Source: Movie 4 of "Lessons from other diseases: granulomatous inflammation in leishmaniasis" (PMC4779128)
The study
A review of granulomas in leishmaniasis, mainly in the livers of mice infected with Leishmania donovani, illustrated with the authors' intravital imaging of liver-resident macrophages (Kupffer cells), parasites and T cells in live mice.

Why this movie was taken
It shows the liver of a living (mT/mG × LysMcre)F1 reporter mouse 6 days after injection of tdTomato-expressing L. donovani amastigotes. Kupffer cells are green and liver sinusoids are red; the parasites carry tdTomato, so they also appear in the red channel. The paper does not explain the blue signal. There is a single panel, an extended-focus view of a time-lapse sequence, with a clock (h:min:s) running from 0 to about 36 min 24 s. About 151 of the frames are distinct. No scale is given.

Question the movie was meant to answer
How are Kupffer cells shaped and arranged in the liver 6 days after infection, and how do they behave over about half an hour?

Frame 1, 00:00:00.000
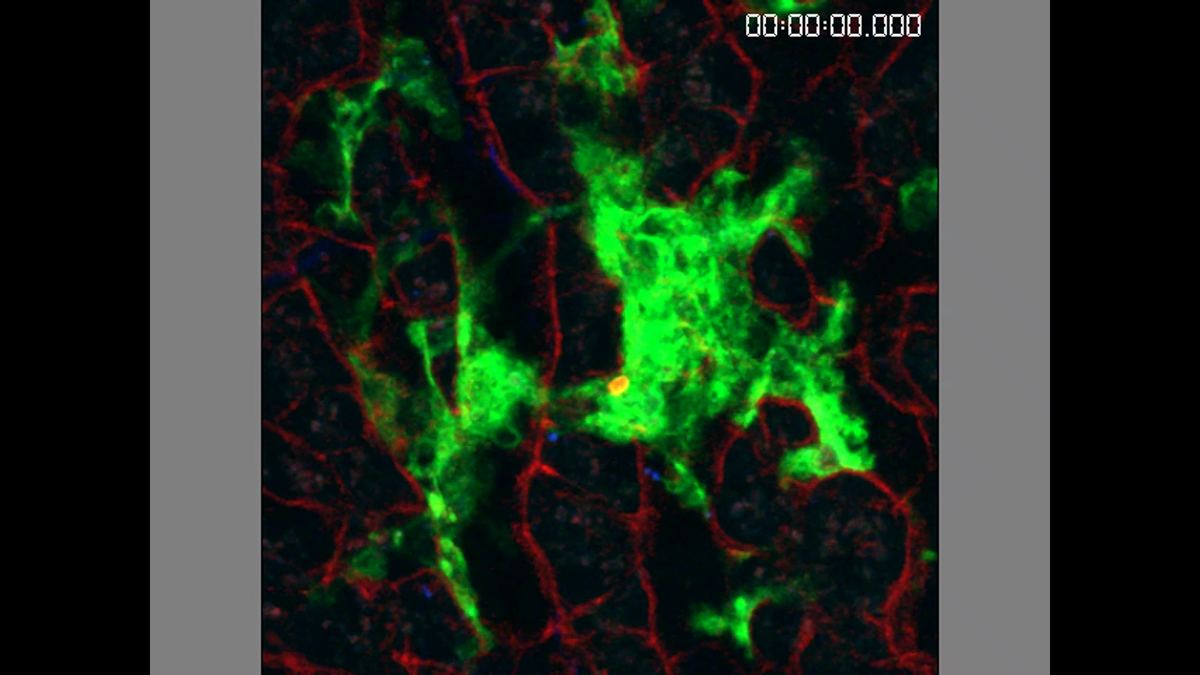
In this living liver, Kupffer cells sit inside the sinusoids, the capillaries between plates of hepatocytes, where they normally lie spread out and strip particles and microbes from slow-flowing blood. In the mT/mG × LysMcre mouse, Cre switches myeloid cells from membrane tdTomato to membrane GFP, so GFP outlines Kupffer cells, though recruited monocytes and neutrophils could carry it too. Unrecombined tdTomato traces the sinusoids, and the dim areas between them are mostly hepatocytes. Leishmania donovani amastigotes live and multiply inside Kupffer cells, and in other work infected cells become the core around which neighbouring Kupffer cells, monocytes and T cells build a granuloma.

At day 6 the macrophages are unevenly distributed: a large GFP-positive mass, too extensive and too subdivided to be a single ordinary Kupffer cell, fills the space between sinusoids and sends arms around vessel-bounded profiles, while elsewhere cells remain slender and branched along the vessels. This fits an early granuloma, probably several closely apposed cells, although the extended-focus projection can merge cells at different depths. One compact, intense tdTomato body overlapping GFP at the mass's edge is probably a parasite, or a cluster of them, inside a macrophage. The half-hour ahead tests whether this assembly is fixed or remodelling.

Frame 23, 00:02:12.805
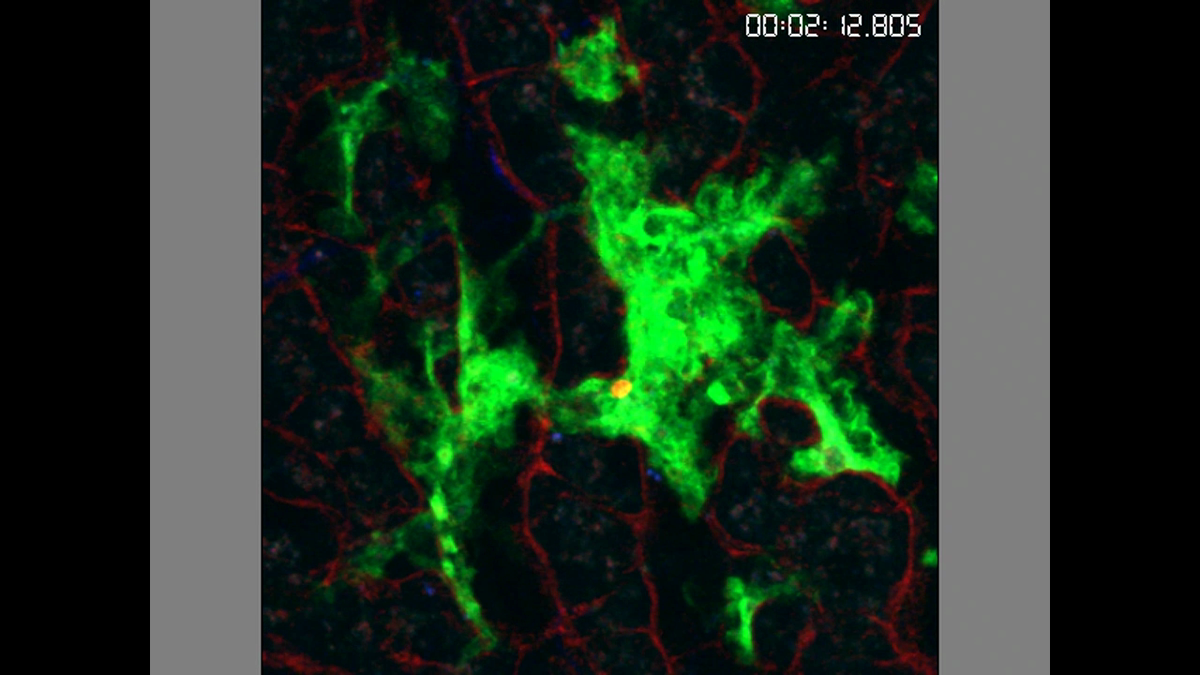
The macrophages in the assembly stay anchored while remodelling their edges within tens of seconds, a speed that fits actin-driven ruffling and protrusion rather than migration of whole cells. The sinusoids barely shift, so breathing or tissue drift cannot explain it. Toward the lower sinusoids, a narrow process becomes a broad tongue continuous with the mass. On the far side, thin curved veils unfold and fold back along the vessel-bounded profiles, and the arm there spreads outward. Such sheets probably sample blood and neighbouring cells, though some could belong to recruited monocytes.

Retraction happens too: the small isolated cell below pulls in its side arm and becomes slender. Between the main mass and its outer arm, a bright GFP-positive strip becomes a compact body, perhaps a withdrawn process or a cell fragment. The putative parasite hardly moves, as expected for an amastigote held inside an anchored macrophage. The elongated cells along the neighbouring sinusoid change much less.

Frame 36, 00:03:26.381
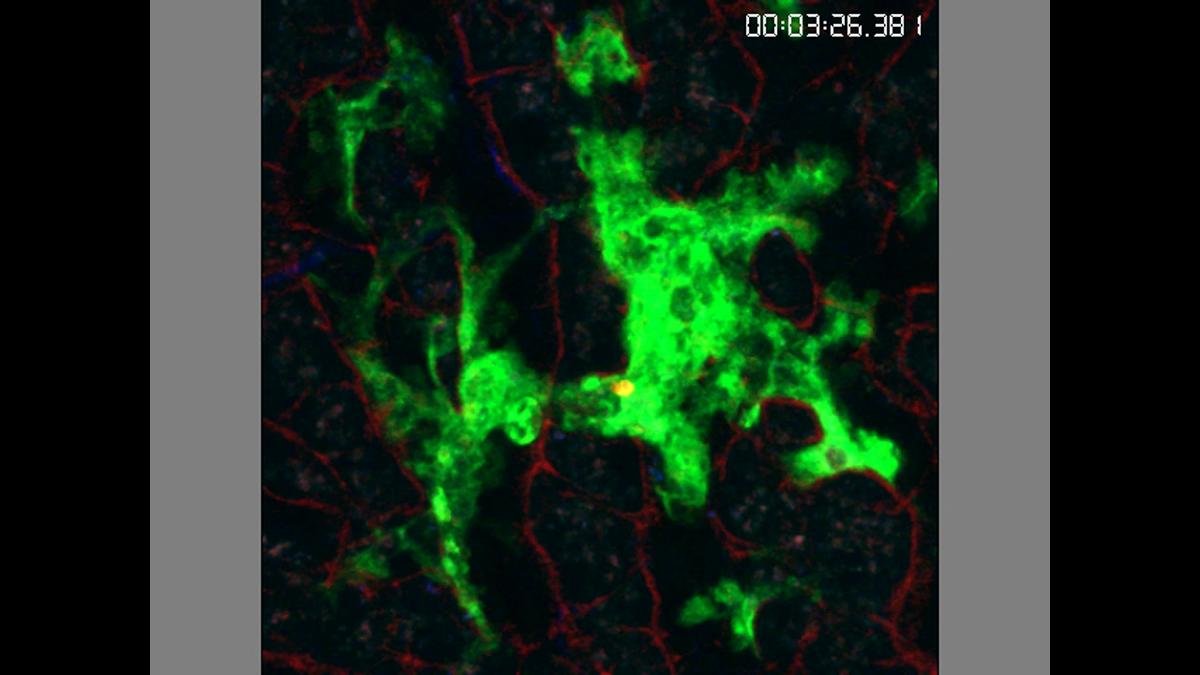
A small GFP-positive cell arrives against the neighbouring macrophage, on the side facing the mass. It is absent at 2:57, whole by 3:12 and still there at 3:26. Its bright rim encloses several dark lobes, as membrane GFP would outline a lobed nucleus. It is probably a neutrophil or monocyte lodging in the sinusoid; in other work LysM-Cre marks nearly all blood neutrophils and most monocytes (PMC5705560). Curled ruffles or macropinocytic cups are possible but fit its sudden, complete appearance less well.

The resident macrophages keep probing from anchored bodies. The small isolated cell pushes out a new lobed side arm within about half a minute. The top of the mass sends a thin process to, or very near, the macrophage above, then withdraws it; contact cannot be proved in projection. The compact body beside the outer arm gives way to lacy folds, which favours a folded process over a stable fragment.

The putative parasite stays put. Sinusoid tdTomato has halved while the vessel walls keep their places, so this is probably bleaching rather than vessel loss.

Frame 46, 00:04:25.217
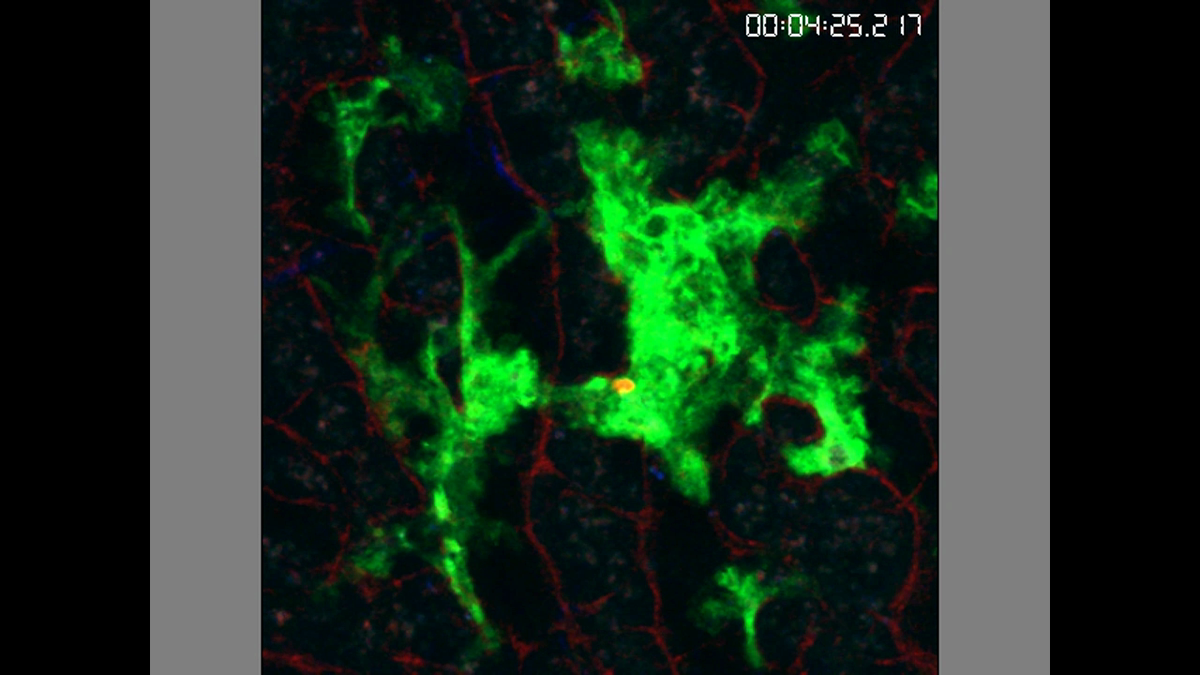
The small GFP-positive visitor crawls along the neighbouring macrophage's edge. It flattens from about 3:56, then shifts by roughly one body length between 4:11 and 4:25, stretching into a bright, blotchy, jagged-edged body. It has moved as a unit for over a minute, which favours a crawling leukocyte over ruffles or macropinocytic cups of the macrophage. Neither uptake nor signalling between the two cells is shown.

The assembly's macrophages redistribute membrane around fixed centres, and the outer arm shows this best. Its far lobe shortens steadily over the minute, while lacy folds on its outer flank fill into a broader, ruffled sheet. A round, GFP-poor body stays beside the same sinusoid throughout. It is probably a nucleus, since membrane GFP would outline rather than fill it, though a large vacuole is possible. If it is a nucleus, the arm contains its own cell body, which supports an assembly of several cells.

The upper arm thins at its tip to a looped veil. The small isolated cell withdraws its side lobe and lengthens a stalk downward, another turn of its probing. The putative parasite remains in place.

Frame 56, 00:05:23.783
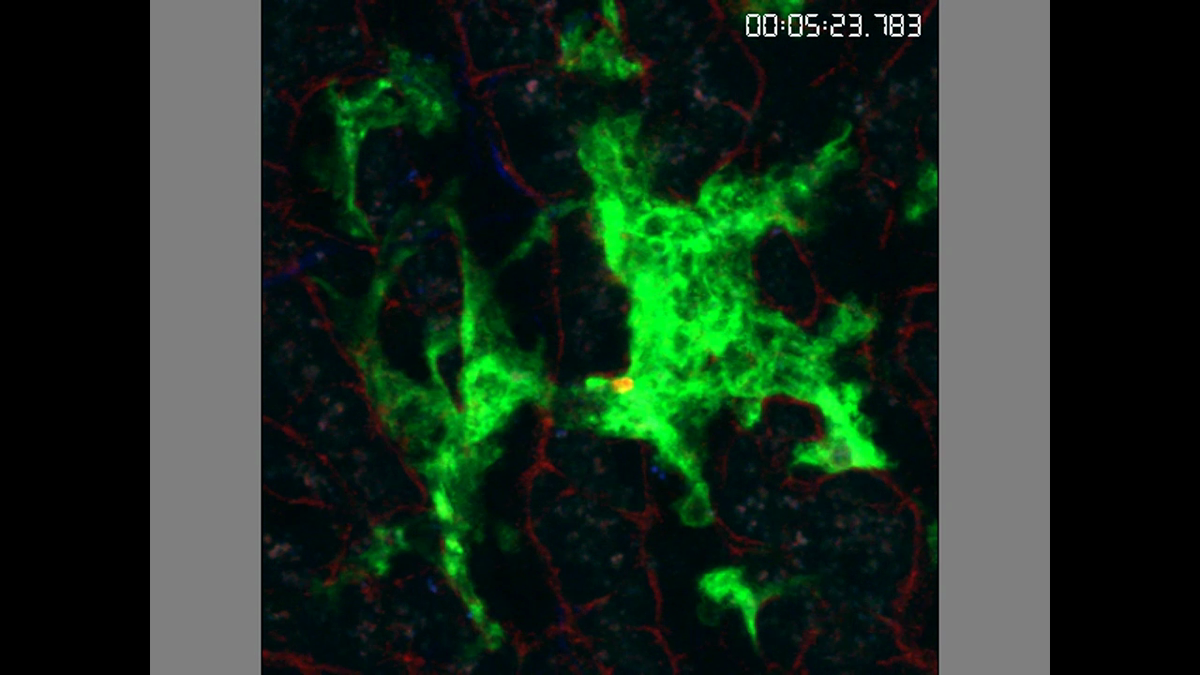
The macrophages extend membrane into the space between the main mass and the outer arm, so the two now look like one sheet. Thin strands cross the gap first, then broaden over about 45 seconds into a GFP-lined meshwork, as expected if actin-driven veils spread and overlap. The projection cannot show whether they touch, and nothing indicates cell fusion. The round, GFP-poor body persists as the arm around it draws out into pointed ends along the sinusoid, which strengthens the nucleus reading.

The small visiting cell is gone from the neighbouring macrophage by 4:40, leaving a smoother edge with a faint veil. Leaving within one 15-second step suits a leukocyte moving on in the sinusoid or out of the imaged depth.

The lower tongue thins to a stalk. A hollow, GFP-rimmed sphere forms at its tip within about 15 seconds, then shrinks slightly and gains a thicker rim. A membrane bleb being retracted is likely, though a macropinocytic cup is possible. The upper arm's looped veil collapses into a fine spike. The small isolated cell bunches its membrane into an upper lobe. The putative parasite stays put.

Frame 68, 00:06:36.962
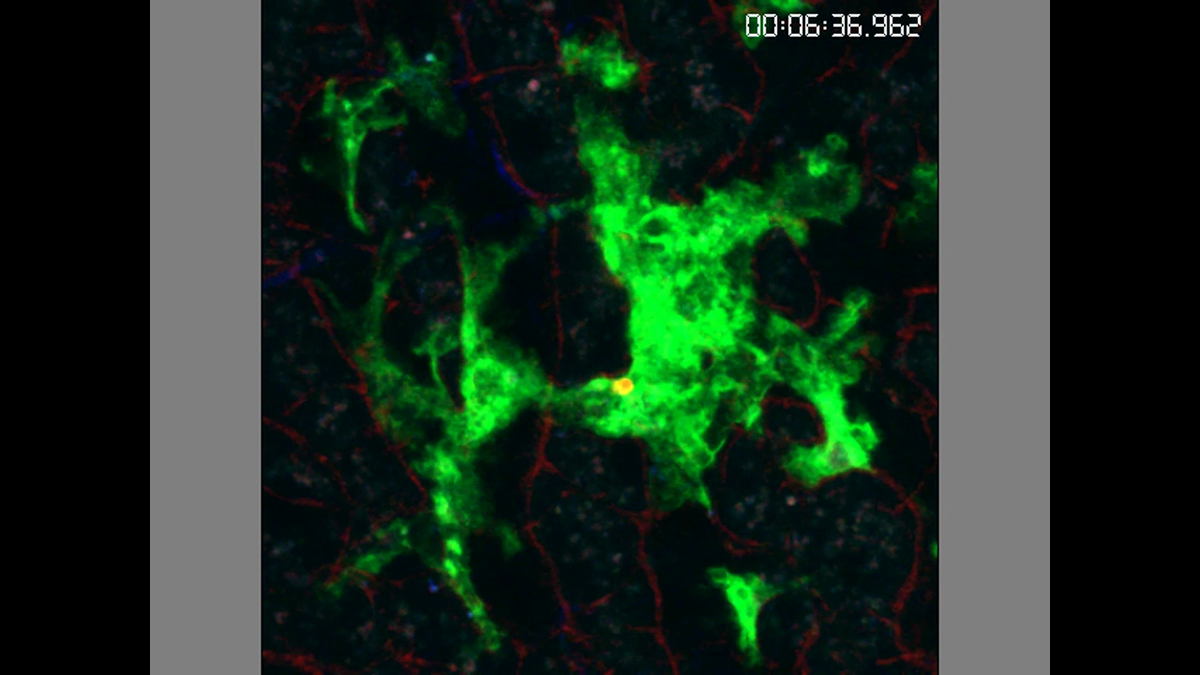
The macrophages now convert narrow processes into broad, thin sheets, suggesting that spikes and veils are alternating states of one actin-driven probing edge. The upper arm's spike gives way within about 30 seconds to a wide, faint veil. Over the next 45 seconds, the veil gains a sharper rim and then a bright knot with a small ring at its tip, where membrane is probably folding back on itself. A macropinocytic cup would look similar.

The sphere on the lower tongue is lost by about 30 seconds as the tongue flattens into a ruffled fan with a pointed tip. It was therefore transient, but bleb and cup remain unresolved.

The meshwork between main mass and outer arm opens into lacy strands, so their apparent merging was reversible overlap, further evidence against fusion. The arm sends a slender finger along the sinusoid, while its round GFP-poor body stays put. The small isolated cell redistributes membrane downward. The putative parasite remains fixed, although membrane beside it spreads toward the neighbouring macrophage.

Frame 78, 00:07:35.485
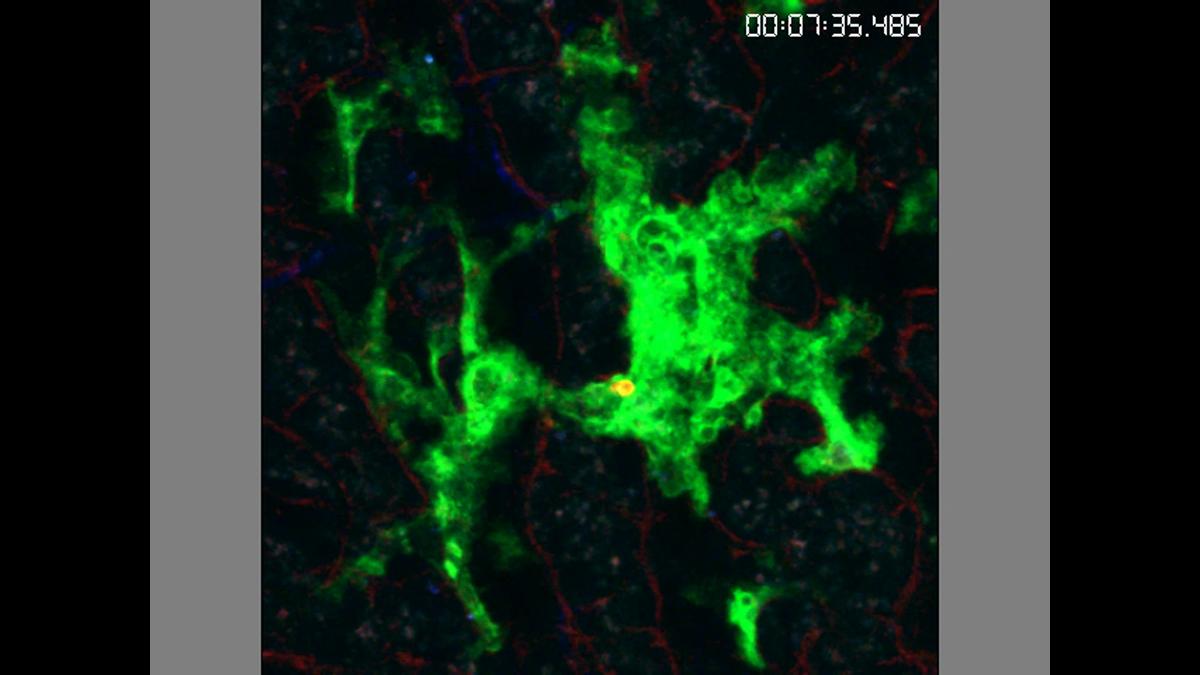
The macrophages now fold much of their edge into GFP-rimmed rings. Along the assembly's lower border, facing the outer arm, a cluster of loops forms within about 30 seconds, then partly condenses into a bright, angular patch. Curling ruffles that close into macropinocytic cups would explain these, but no fluid uptake is shown, and stacked folds would look similar in projection.

Near the base of the upper arm, a GFP-poor lens beneath a bright arc, recognisable since the first frame, opens into a rounder ring, with a smaller ring below it. Its long stay in one place suits a vacuole, a nucleus or a cleft between cells better than a passing ruffle.

The gap beside the outer arm fills again, so overlap there is recurrent as well as reversible. The arm's slender finger hooks over, then ends as a blunt veil. The upper arm's veil and knot condense into a narrower, longer, ruffled process, and the lower tongue becomes a blunt lobe. The small isolated cell loses its side lobe, leaving a ring at its top. The putative parasite stays put despite the nearby ruffling.

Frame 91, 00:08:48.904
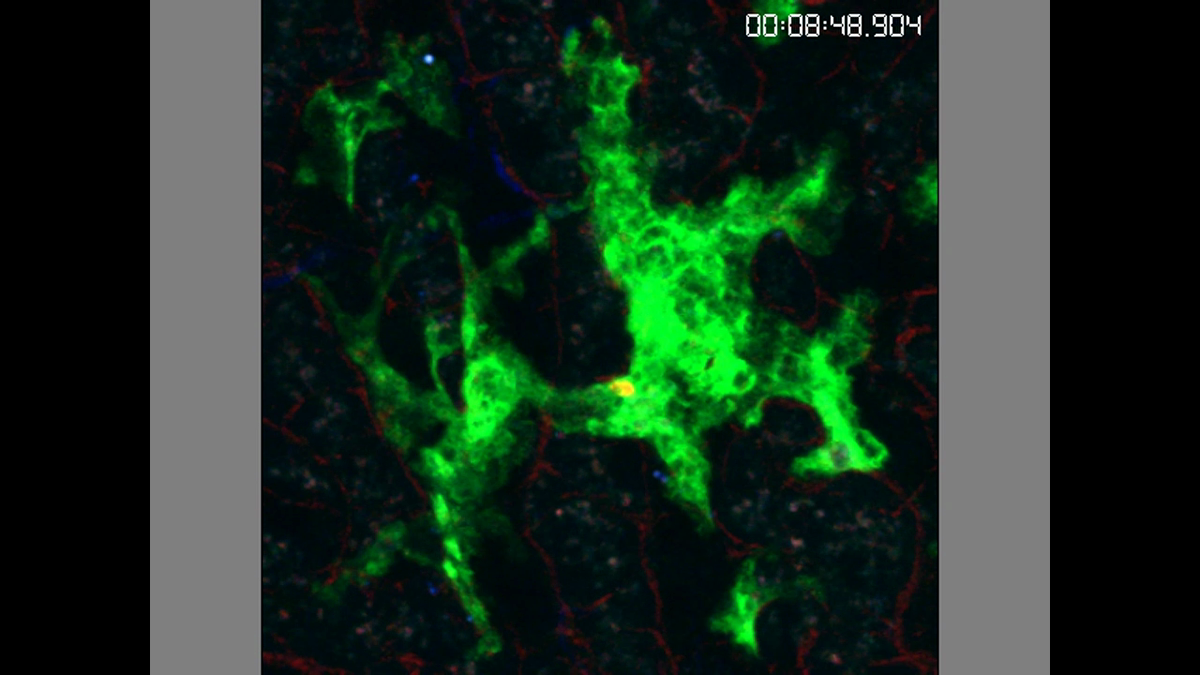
The macrophages keep turning over their folded membrane, while a GFP-poor space near the upper arm's base deforms in place. Its ring flattens to a small oval within about 45 seconds and then opens into arcs, but the space and its upper arc keep the position they have held since the first frame. This fits a deformable compartment or a cleft between cells better than a dissolving ruffle; which of these it is stays open. Another GFP-rimmed ring forms on the assembly's lower border, beside a small GFP-free slit, so folding recurs at new sites.

The top of the mass first rounds into a loop, then sends lacy strands that broaden into an apparently continuous column with the macrophage above. This renewed approach could allow contact between cells, but the projection cannot prove it. The upper arm's broad veil meanwhile narrows to a bright ridge with a faint skirt, and the gap beside the outer arm thins again.

The small isolated cell loses its ring and becomes spiky, while the macrophage farthest from the mass, previously quiet, spreads a side veil. Probing is therefore not confined to the assembly. The putative parasite and the arm's probable nucleus stay anchored.

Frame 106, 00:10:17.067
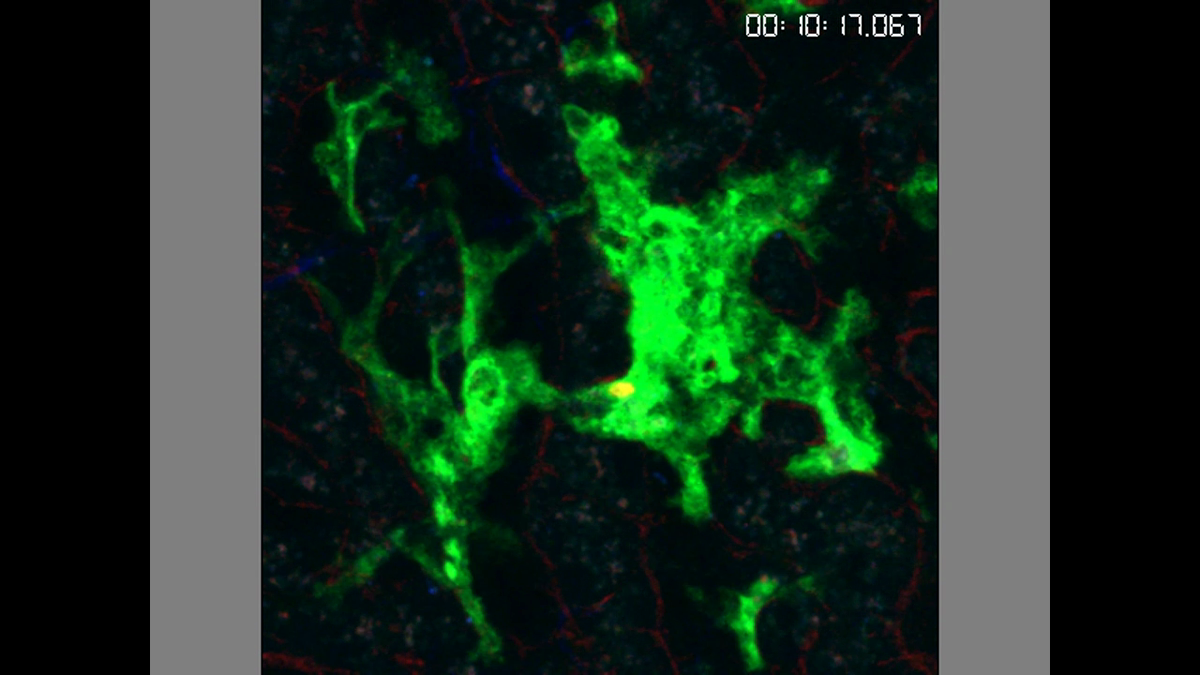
The assembly and the macrophage above it now separate, so their apparent column was a temporary overlap or contact. The bridge thins over about 45 seconds and then parts. The gap widens as the mass's side draws back, its tip opening into a GFP-rimmed loop, while the upper cell keeps a flat-ended foot. Two edges parting cleanly argues for separate cells rather than fusion, though severing of a shared process cannot be excluded.

The lower tongue again swells into a hollow, rounded tip within about 15 seconds, then shortens to a blunt stalk. Recurrence at one tip suits a site that repeatedly blebs or ruffles, as retraction follows each time. The rings along the lower border dissolve, but a small GFP-free slit among them persists, perhaps a gap between cells or a vacuole.

The upper arm's ridge spreads into lacy membrane, and the farthest macrophage withdraws its veil while lengthening its stalk. The putative parasite remains anchored, as does the arm's probable nucleus.

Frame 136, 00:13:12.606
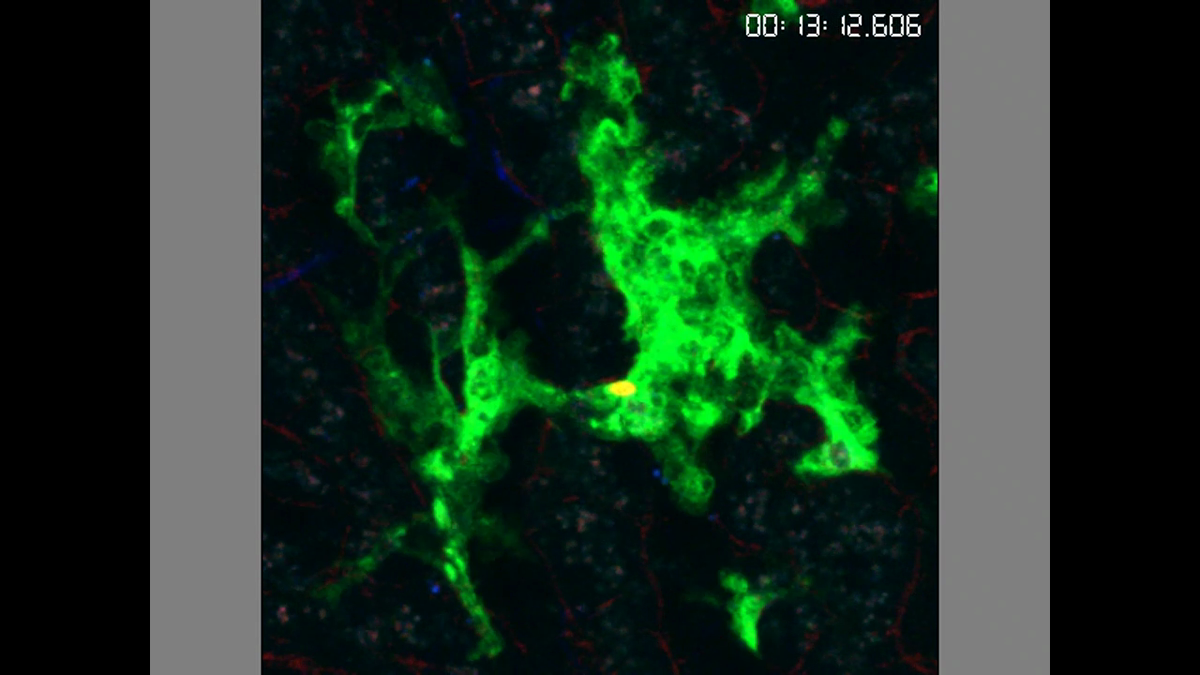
The assembly and the macrophage above it reach toward each other again, so their earlier parting was one phase of repeated approach and withdrawal. The top of the mass first raises two side-by-side fingers, which merge into a hooked column within about 30 seconds. The upper cell then spreads its foot into lacy folds, and by the end only thin strands lie between them. Both edges move, as expected of two cells probing one space, but contact remains unproved.

The GFP-free slit in the lower mass closes by about 11:45, after more than three minutes in one place. A gap between cells or folds that overlying membrane finally covers is likely, although a vacuole is possible. The upper arm alternates again, sending out a thin veil that gives way within 30 seconds to a slender, knobbed finger. The lower tongue narrows, flares and then ends in a hollow tip for a third time, further evidence for a locally active site.

The small isolated cell withdraws its side arms, then pushes out short lobes. The farthest macrophage lengthens its stalk. The putative parasite and the arm's probable nucleus stay anchored.

